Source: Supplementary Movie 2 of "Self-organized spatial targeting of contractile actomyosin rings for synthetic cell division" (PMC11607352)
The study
The authors work towards a division module for synthetic cells. They enclose purified actin, the crosslinker fascin, the motor myosin II and the E. coli proteins MinD and MinE in giant unilamellar vesicles, and test how the two systems affect each other and the membrane. No living cells are filmed. Actin is tied to the inner membrane leaflet by biotin-neutravidin links; MinD and MinE bind to and leave the membrane using ATP.

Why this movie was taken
It is a time-lapse of one vesicle at the higher fascin/actin ratio (0.5): 4 µM actin, 2 µM fascin, 0.05 µM myosin II, 50 g/L Ficoll70 (crowder), 3 µM MinD, 3 µM MinE, 5 mM ATP. Four panels, left to right: green (EGFP-MinD), magenta (ATTO647-actin), their merge, and brightfield; the panel assignment is inferred from the colours and the paper's labels. Confocal microscopy; whether it is a single plane is not stated. Clock hh:mm:ss, 0 to about 18 min, 70 frames, on average about 16 s apart. Scale bar 10 µm.

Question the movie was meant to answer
How do the MinD signal, the actomyosin structures and the outline of the vesicle behave over time, and how do they relate to each other?

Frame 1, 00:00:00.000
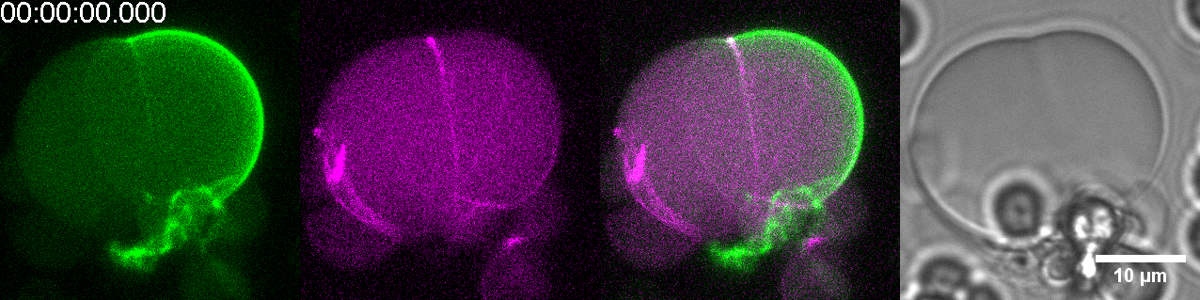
The vesicle is a cell-sized lipid bag holding two protein machines that share its inner membrane leaflet. MinD binds the membrane with ATP, and MinE triggers hydrolysis and release. In other liposome reconstitutions this cycle yields pulsing, pole-to-pole and circling patterns [PMC6823393]. Fascin packs actin filaments into stiff bundles, biotin-neutravidin ties them to the membrane, and myosin II can slide and tension them. The experiment asks whether Min patterns move or reorganise the actomyosin, and whether the two together reshape the membrane.

At this moment MinD is strongly polarised: it lines the membrane of one half as a bright, continuous cap, while the other half carries little above the lumenal MinD pool. A single frame cannot say whether this is one phase of an oscillation. Actin is already bundled. One bundle runs from top to base, fainter strands arc on either side of it, and a thicker mass lies along the MinD-poor side. MinD haze takes an intermediate level between the bundle and the arc on the MinD-poor side, as if only the near or the far wall were coated there. The bundle therefore probably lies on the membrane, as part of a hoop, rather than crossing the lumen. Where it meets the top membrane the outline is notched by about 0.3 µm and the cap ends, so the hoop probably pulls inward and may border MinD, though one coincidence proves neither. Tangled MinD-rich material at the base is probably folded or tubular membrane, since it contains little actin and looks crumpled in brightfield.

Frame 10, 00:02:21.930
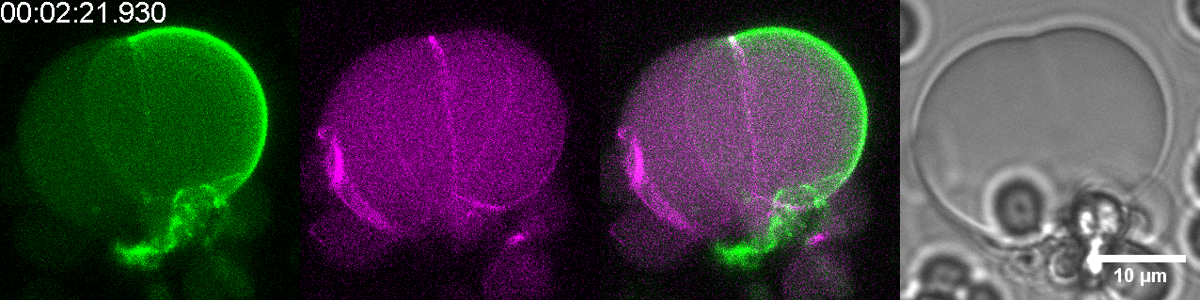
MinD is holding a stable polarity rather than cycling between the two sides. The same half keeps its continuous cap for more than two minutes, and no band leaves it or appears on the opposite membrane. This rules out a fast pole-to-pole oscillation but not a slow one: a sister vesicle in the study changes sides only every two to three minutes. ATP-driven exchange can continue within a stationary pattern, but this movie cannot show turnover.

The actin bundle stays anchored at the notch, where the cap still ends. Both outer flanks of the vesicle have slid about 0.3–0.4 µm toward the MinD-rich side, so this is whole-vesicle movement rather than a lobe bulging sideways; only a slight rise of the top of the MinD-rich lobe could be a shape change. MinD haze continues past the bundle to a curved edge on the MinD-poor side, and a thin actin strand runs along that edge too. Bundle and strand together probably form one membrane-bound hoop seen obliquely, with the near wall and the far wall each changing from coated to bare at its own half. MinD then stops at actin on both walls, which is correlation only.

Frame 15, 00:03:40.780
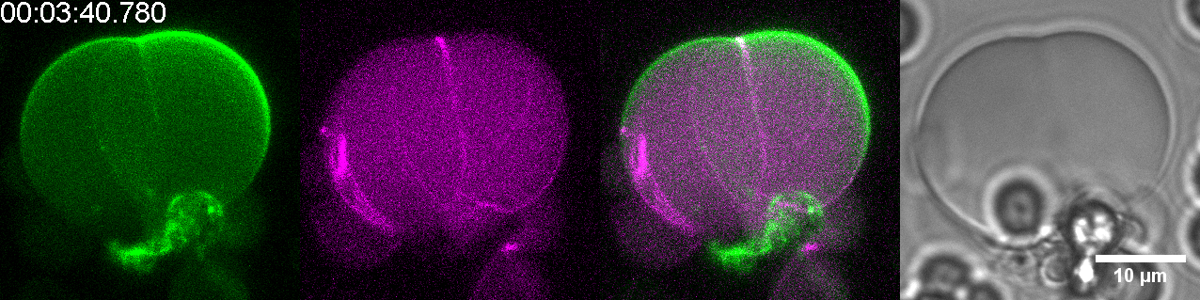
MinD has broken its one-sided polarity and is now loading onto the membrane that was bare. Release comes first: the cap's lower flank and its strand to the basal tangle fade from about 3:09, and by 3:25 that flank has lost roughly a third of its signal while the opposite lobe is still nearly bare. By 3:40 MinD lines the formerly poor lobe, brightest beside the notch and grading to almost nothing farther down its flank. The stable polarity was probably a long phase of a slow oscillation or wave, although one switch does not establish a cycle.

MinE-stimulated release probably put MinD into the lumen, where it could recharge with ATP and rebind. The graded coat, strongest next to the old cap, fits recruitment spreading across the notch better than even rebinding over the bare lobe. The actin boundary is therefore no permanent barrier, though it may help set where MinD pauses. Nor is it static: the notch and bundle have slid about 1 µm toward the emptying lobe, roughly half of it in the last 16 s while the outer flanks barely moved, and the top of that lobe sinks by about 0.3 µm.

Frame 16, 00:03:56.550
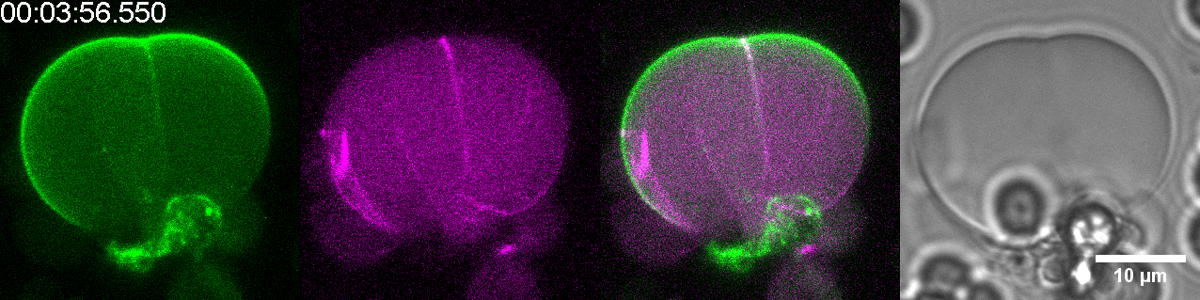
MinD is moving around the vesicle as a domain, leaving one lobe from behind while filling the other ahead. On the old cap, the lower and outer flank has emptied first, and the remaining signal tapers upward to its strongest stretch beside the notch. In the opposite lobe, the coat has brightened and extends farther down the outer flank, alongside the thick actin mass, still grading away from the notch. MinD stays continuous across the notch, so this looks more like a wave than simple release and rebinding at the far pole. Locally, MinE probably outpaces MinD binding at the trailing edge, while MinD recruits more MinD at the leading edge, but MinE is not visible.

MinD now also traces the actin bundle more clearly, although the actin there has barely changed in brightness. Constant channel bleed-through is therefore unlikely; MinD probably coats membrane along the bundle, perhaps a shallow furrow under the hoop. The bundle and notch keep sliding toward the emptying lobe, by another 0.4 µm or so. MinDE patterns on flat membranes push biotin-anchored streptavidin out of MinD-rich zones [PMC6158289], so MinD could be pushing the tethered actin here; tension or lobe-area changes could do the same.

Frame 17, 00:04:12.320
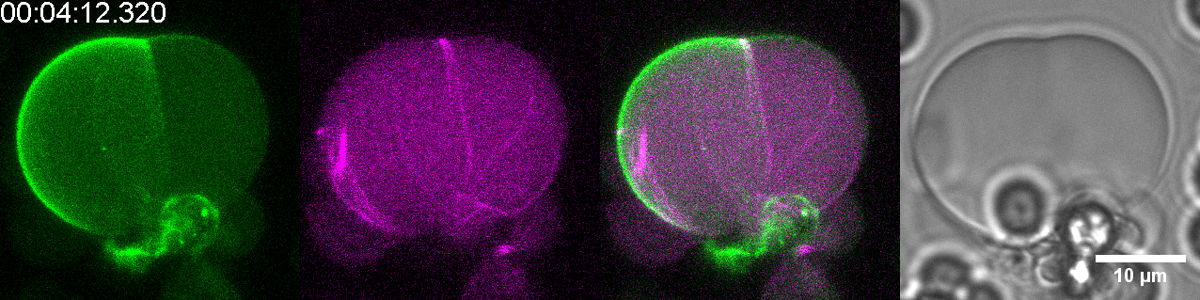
MinD has completed the switch: it now lines the opposite lobe, while the membrane beside the notch that held the strongest remnant of the old cap has emptied within one 16 s interval. From the first dimming of the lower flank at about 3:09, the whole reversal took about a minute after minutes of near-stasis, as expected if MinE accumulates on MinD-coated membrane until release outruns rebinding.

The new MinD cap stops abruptly at the notch, and its haze steps down along the actin bundle. This strengthens the case that the actin hoop, or a furrow under it, helps stop the domain. Freely diffusing MinD should blur such a step within seconds, so the haze is probably MinD bound to the near and far walls of the lobe, seen in projection, and the step is the edge of that coat on the membrane rather than a wall across the lumen.

Both outer flanks have shifted by 0.2–0.3 µm toward the newly coated side while debris nearby stays put, so the vesicle has probably moved as a whole rather than bulged. The notch has not followed: it remains about 1 µm closer to the emptied lobe than before the switch, and the two lobes now stand almost level.

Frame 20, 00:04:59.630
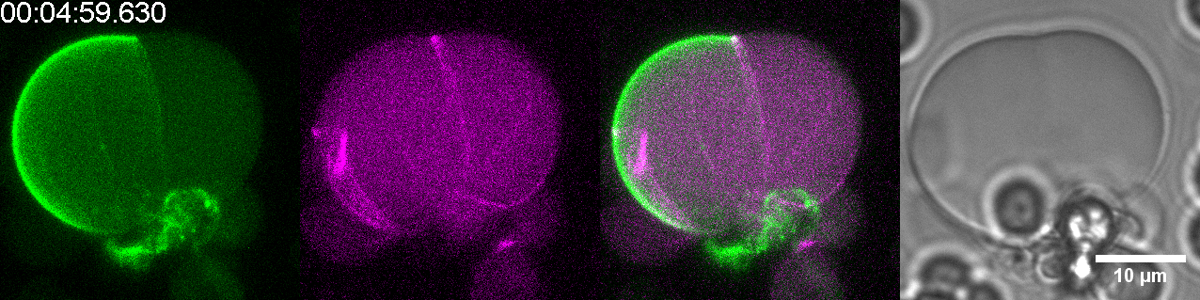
MinD has settled into a second long phase of polarity, now on the opposite lobe. For about 47 s its cap stays continuous and ends sharply at the notch, while the emptied lobe remains bare. This rapid switch followed by a hold fits a slow, relaxation-like oscillation, though a return switch is still needed to show a cycle.

The MinD boundary also follows the actin anchor. The notch stays displaced toward the emptied lobe until 4:43; then, in one 16 s interval, the top of the bundle moves back by more than 1 µm toward the MinD-rich lobe, and the cap's edge moves with it. The slide made during the switch is thereby largely undone, although MinD has not moved, so the cap alone does not dictate where the hoop sits. The lower bundle moves less, so the bundle now looks tilted and bowed.

The top of the emptied lobe, which had sunk by 0.8 µm during and after the switch, rises again by about 0.7 µm in the same interval, with no MinD coat on it. Lobe height therefore does not simply report MinD binding. Both outer flanks shift the same way by about half a micrometre, so whole-vesicle movement contributes; elastic recoil of the hoop, membrane flow, myosin tension or tilting are other possibilities.

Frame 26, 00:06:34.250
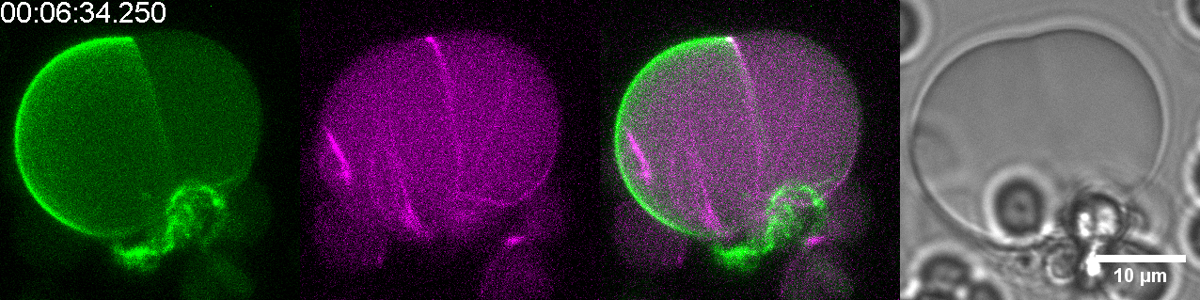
MinD holds its second polarised phase, now more than two minutes old, while the actin beneath its cap rearranges. The cap stays continuous and still ends at the notch, and its haze steps down along nearly the whole bundle, so the actin hoop or a furrow under it remains a good candidate for the boundary. At 6:34 the hold begins to loosen: the cap's lower flank has dimmed by about a tenth, and a trace of MinD has appeared along the whole flank of the opposite lobe.

The thick actin mass proves to be at least two structures: a dense rod and a looser mesh along the lower flank. Until about 5:31 they look joined. By 5:46 the rod has tilted sharply and the mesh has shifted inward, where it then appears as a narrower bundle converging on the base. The rod next swings back through upright to the opposite tilt by 6:34, roughly 60° in under a minute, so it cannot be firmly tethered along its length.

Loss of a tether or myosin pulling could explain this, as could turning in depth. A passing MinD wave is unlikely, because the rod broke free and turned well before the cap began to dim. The outline barely changes.

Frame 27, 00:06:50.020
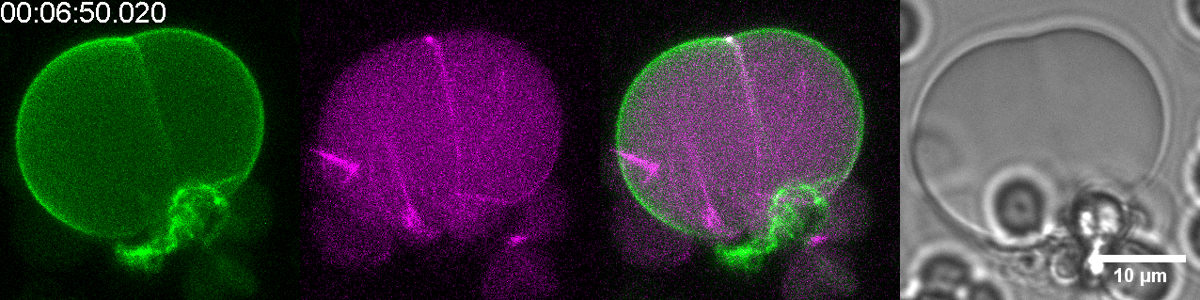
MinD is now making the return switch: it has loaded onto the lobe it left about two and a half minutes ago, while the coat on the other lobe thins. This supplies the step missing from the oscillation argument, although one round trip does not establish a regular period. The refilling lobe was essentially bare at 6:34, but MinD now lines it from the notch to the base. The old cap is dimmer around its whole flank and strongest beside the notch. MinE-stimulated release probably feeds rebinding through the lumen, but a wave faster than the 16 s sampling remains possible.

The haze step across the spanning bundle has weakened as both lobes carry MinD, so the step depends on the Min phase while the bundle and notch persist.

The dense actin rod has swung further, to nearly horizontal, and its tip reaches or slightly crosses the MinD-lined edge. It may be poking the membrane, or lie partly outside the vesicle, which would weaken my tether-loss and myosin explanations. No clear bulge appears there in brightfield.

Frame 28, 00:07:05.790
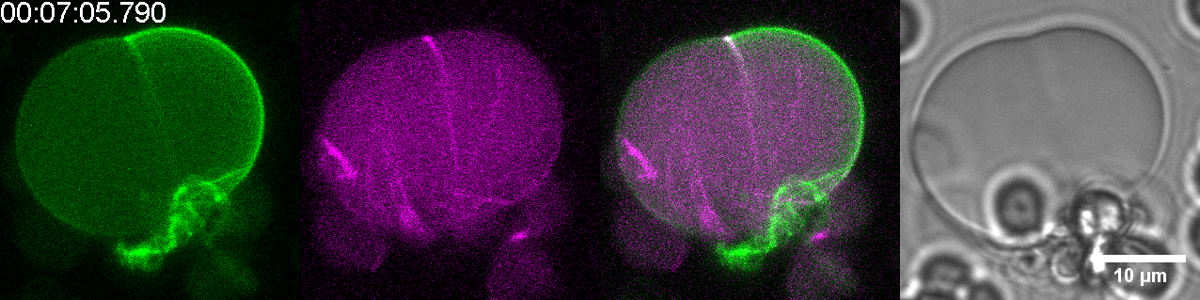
MinD has completed the return switch: the lobe with the actin rod has lost nearly all its coat within one 16 s interval, including the stretch beside the notch, while the opposite lobe now carries a brighter continuous cap. The sequence resembles the first switch: both lobes are briefly coated, the last strong remnant sits by the notch, then it collapses. It differs in how the new coat arrives, since this time MinD brightens almost evenly along the whole flank instead of spreading down from the notch, which fits rebinding from the lumen better than a wave. The repeat supports a relaxation-like oscillator, with MinE probably building up until release wins and freed MinD reinforcing the new cap. The half-cycle was about three minutes, but a regular period still needs more switches.

The cap again stops at the actin-marked notch, and the haze is now slightly higher on the newly coated side of the bundle, a weak step of reversed sign. The bundle therefore marks the cap's edge in both directions. MinD still traces its upper part, consistent with a coated furrow under the hoop.

The rod has swung back to a steeper tilt with its tip at or just inside the edge, so the earlier possible crossing need not mean membrane poking. The lower bundle looks broader, perhaps splayed or turned in depth, while the two-lobed outline holds.

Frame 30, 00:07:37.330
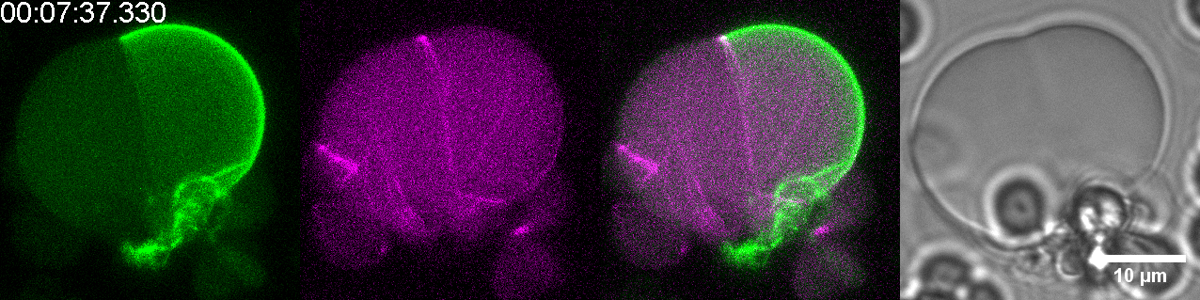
MinD is consolidating its third polarised phase: over about 30 s the cap becomes brighter and looks thicker, while the haze in the emptied lobe falls. MinD released in the switch is probably still being recaptured by the new cap, where bound MinD recruits more. The switch therefore has a fast collapse and a slower filling tail.

The haze step along the actin bundle sharpens, and it is now the only one. In the first phase on this lobe, MinD on one wall reached past the bundle to a second actin arc; that strip is now as dim as the bare lobe. Either the hoop has turned more edge-on, so that its two halves overlap, or MinD on that wall now stops earlier. The MinD trace on the bundle fades to little more than an edge while the actin persists, again arguing against constant bleed-through.

The actin anchor and the cap's edge slide together by about 0.6 µm toward the MinD-poor lobe, while the outer flank of the rich lobe stays nearly still and its top rises by about 0.3 µm. During the first switch, too, the hoop moved away from the lobe that was filling, before recoiling. MinD pushing anchored actin aside, or extra area in the coated lobe, could explain that shared direction; membrane flow and tension remain possible. The rod keeps pivoting modestly at the edge; the two-lobed outline holds.

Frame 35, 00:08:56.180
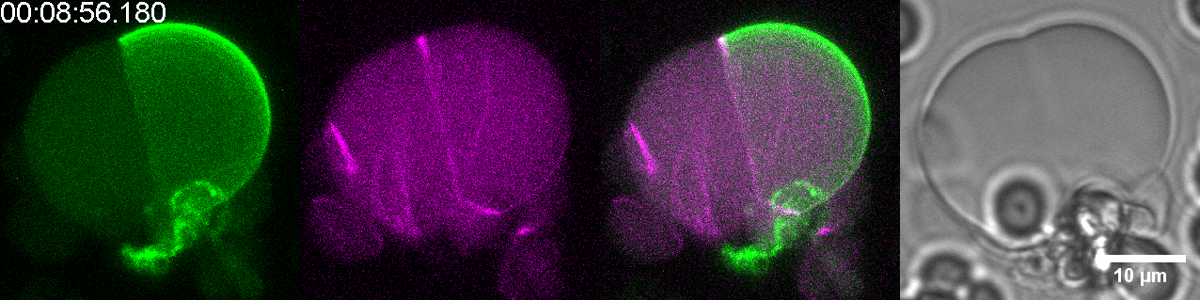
MinD is starting to leave its third cap from the base upward, about two minutes after it formed. The coat stays continuous until 8:24, though already a little weaker next to the base. By 8:40 the lower flank dims and the MinD-lined strand joining it to the basal tangle disappears; by 8:56 that flank is nearly bare and the coat is strongest toward the notch. MinE-driven release probably wins first near the base. The strand may also have turned out of view or been drawn flat.

The opposite lobe still has no clear coat, so release precedes visible rebinding there. The first switch began in the same order, with the lower flank and strand fading for about half a minute before the other lobe filled. Loss from the base is therefore an early step of the Min cycle here, not proof that a switch will follow.

The haze step still follows the actin bundle, now straighter. The notch first slides another 0.5 µm toward the poor lobe by 8:24, while the top of the MinD-rich lobe rises by about 0.5 µm; both then return by 8:56. The outer flanks meanwhile shift about 0.7 µm toward the MinD-rich side, so the anchor ends displaced relative to the vesicle body. The rod pivots steeper, mostly after 8:08, during stable polarity, so the Min switch is not needed to turn it.

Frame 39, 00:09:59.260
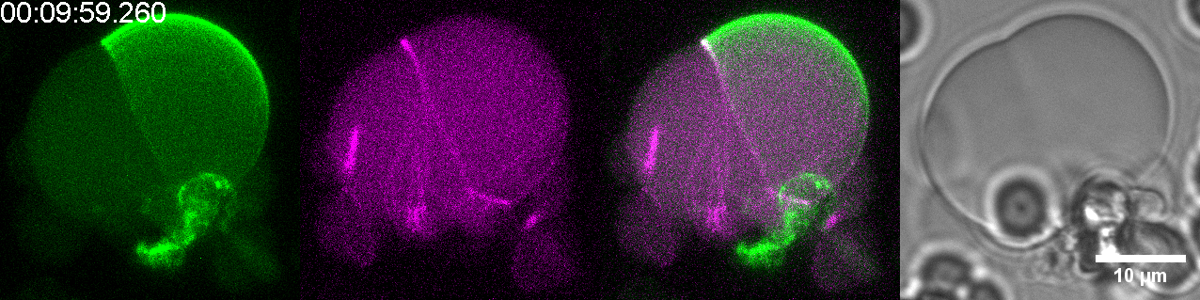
MinD has not switched sides: release from the lower flank stalls, and the cap draws back toward the notch over about a minute. The lower coat is nearly gone by 9:27, then the cap holds or slightly re-extends, while its upper stretch looks thicker and the opposite lobe stays bare. My earlier reading that MinD was leaving the cap therefore needs softening. Probably much of the released MinD rebinds the upper cap instead of crossing, with MinE-driven release not yet winning there.

The MinD-rich lobe rises about 1 µm while the notch slides about 2 µm toward the poor lobe. The cap's edge and bundle top move with it, and the bundle tilts further. The round particle beside the base stays put, so stage drift is unlikely; vesicle rotation, membrane redistribution or bundle tension could contribute, and polarity alone is unproven as the cause.

The dense actin rod swings past vertical, mainly between 9:27 and 9:43, opposite to the bundle's tilt, and now lies inside the edge, so rigid vesicle rotation cannot explain both and membrane poking is unsupported.

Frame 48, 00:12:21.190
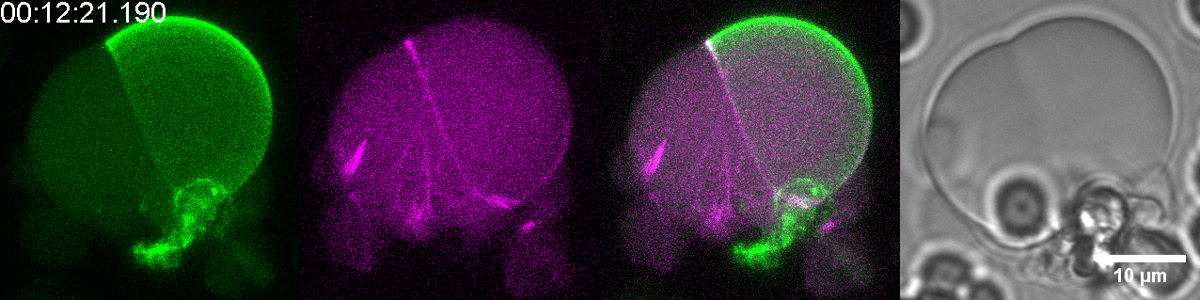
MinD has locked into its third polarised phase rather than switching again. The cap has now lasted more than five minutes, about twice the previous half-cycle, with the opposite lobe still bare, so the earlier two switches do not set a regular period. The lower flank, which had nearly emptied, regains a thin coat by 10:30 and largely keeps it, so the partial release was reversible. Rebinding probably balances MinE-driven release; slowing chemistry or pinning of the domain at the notch could also prolong this state, but the movie cannot separate them.

The cap's edge and haze step stay on the spanning bundle, whose anchor moves little (the whole vesicle by roughly 0.3–0.4 µm), so the earlier slide has stopped without a Min switch.

The actin keeps rearranging: the rod rights itself by 10:30, then tilts to about 30° from vertical, while the thin bundles fan out from a focus at the base. Myosin could gather such a focus, but focus changes or vesicle rotation remain possible.

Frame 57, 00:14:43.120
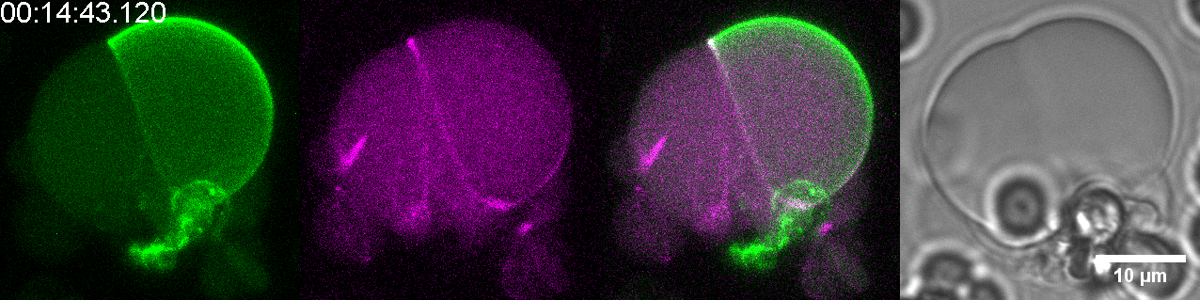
MinD remains locked in its third polarised phase, with no sign of a new switch: the cap is now more than seven and a half minutes old, the lower flank keeps its thin coat and the opposite lobe stays bare. The cap's edge and haze step still follow the nearly stationary bundle. This stable balance of binding and release, or pinning at the bundle, now outlasts both earlier switches combined, so sustained oscillation is unsupported here.

The dense actin rod instead wobbles in place. It rights itself from about 30° off vertical to about 15° by 12:36 and leans back to 30° by 12:52. It then tips twice to around 70°, at 13:24 and again at 13:55, recovering to about 35° between, and each of these large swings takes a single 16 s interval. It ends near 40°. It also looks shorter when most tilted, so part of the motion is probably turning in depth. These reversals around a roughly fixed centre suggest a loosely held bundle turning by thermal motion, which is plausible for a rod a few micrometres long. I would therefore put less weight on myosin pulling, though it is not excluded. The basal actin focus and faint fan persist, and the two-lobed outline holds.

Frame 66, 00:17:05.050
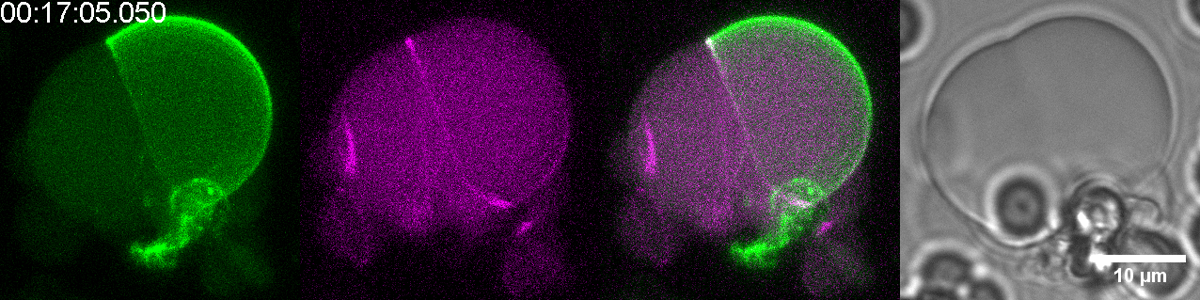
MinD stays locked in its third polarised phase: the cap is now about ten minutes old, its edge and haze step still follow the nearly still spanning bundle, and the opposite lobe remains bare. The two early switches therefore look more like a transient that settled than a sustained oscillation, at least so far. If ATP had run out while MinE was still active, the cap should have dissolved, so binding probably still matches release, although turnover cannot be seen.

The actin rod keeps turning, now slowly and steadily. It moves from about 40° off vertical through upright near 16:17 to a slight opposite tilt, looking gently bowed. Its visible length grows from roughly 4 to 5.5 µm, so it is probably also rotating into the focal plane, and earlier tilts were only projections. This fits a loosely held bundle, though weak myosin or membrane forces remain possible.

The basal actin focus becomes more diffuse, through loosening or defocus. The notch and two-lobed outline hold, with no progressive constriction.

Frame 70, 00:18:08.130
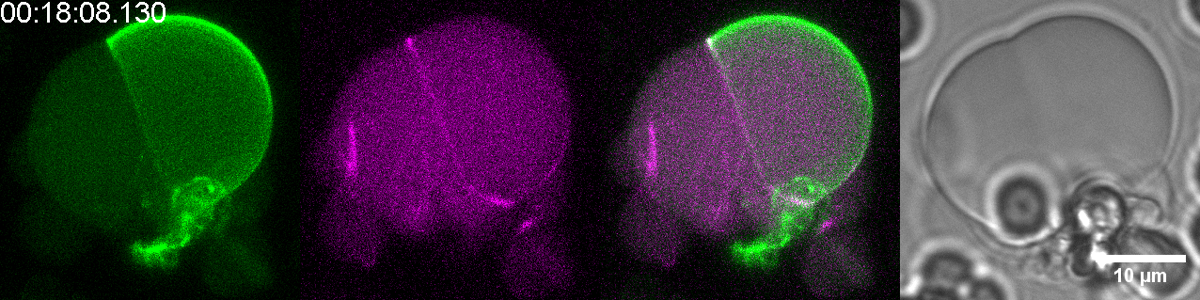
MinD ends the movie still locked in its third polarised phase, now about eleven minutes old. The cap ends at the actin-marked notch, the haze step follows the spanning bundle, and the opposite lobe stays bare. With no further switch, the record is two early reversals followed by a lasting stationary pattern. Pinning of the domain at the bundle or fold could explain this, but so could a balanced Min reaction alone, and one vesicle without an actin-free comparison cannot decide.

The dense actin rod rocks by about 10–15° through upright and back, looking shorter near 17:36 and then recovering. The slow, steady turning I described last time was therefore probably part of a reversible wobble, as expected for a loosely held bundle moving thermally in three dimensions, with MinD static throughout.

The spanning bundle, notch and two-lobed outline hold. The actomyosin may maintain this shape, but it shows no progressive constriction toward division.

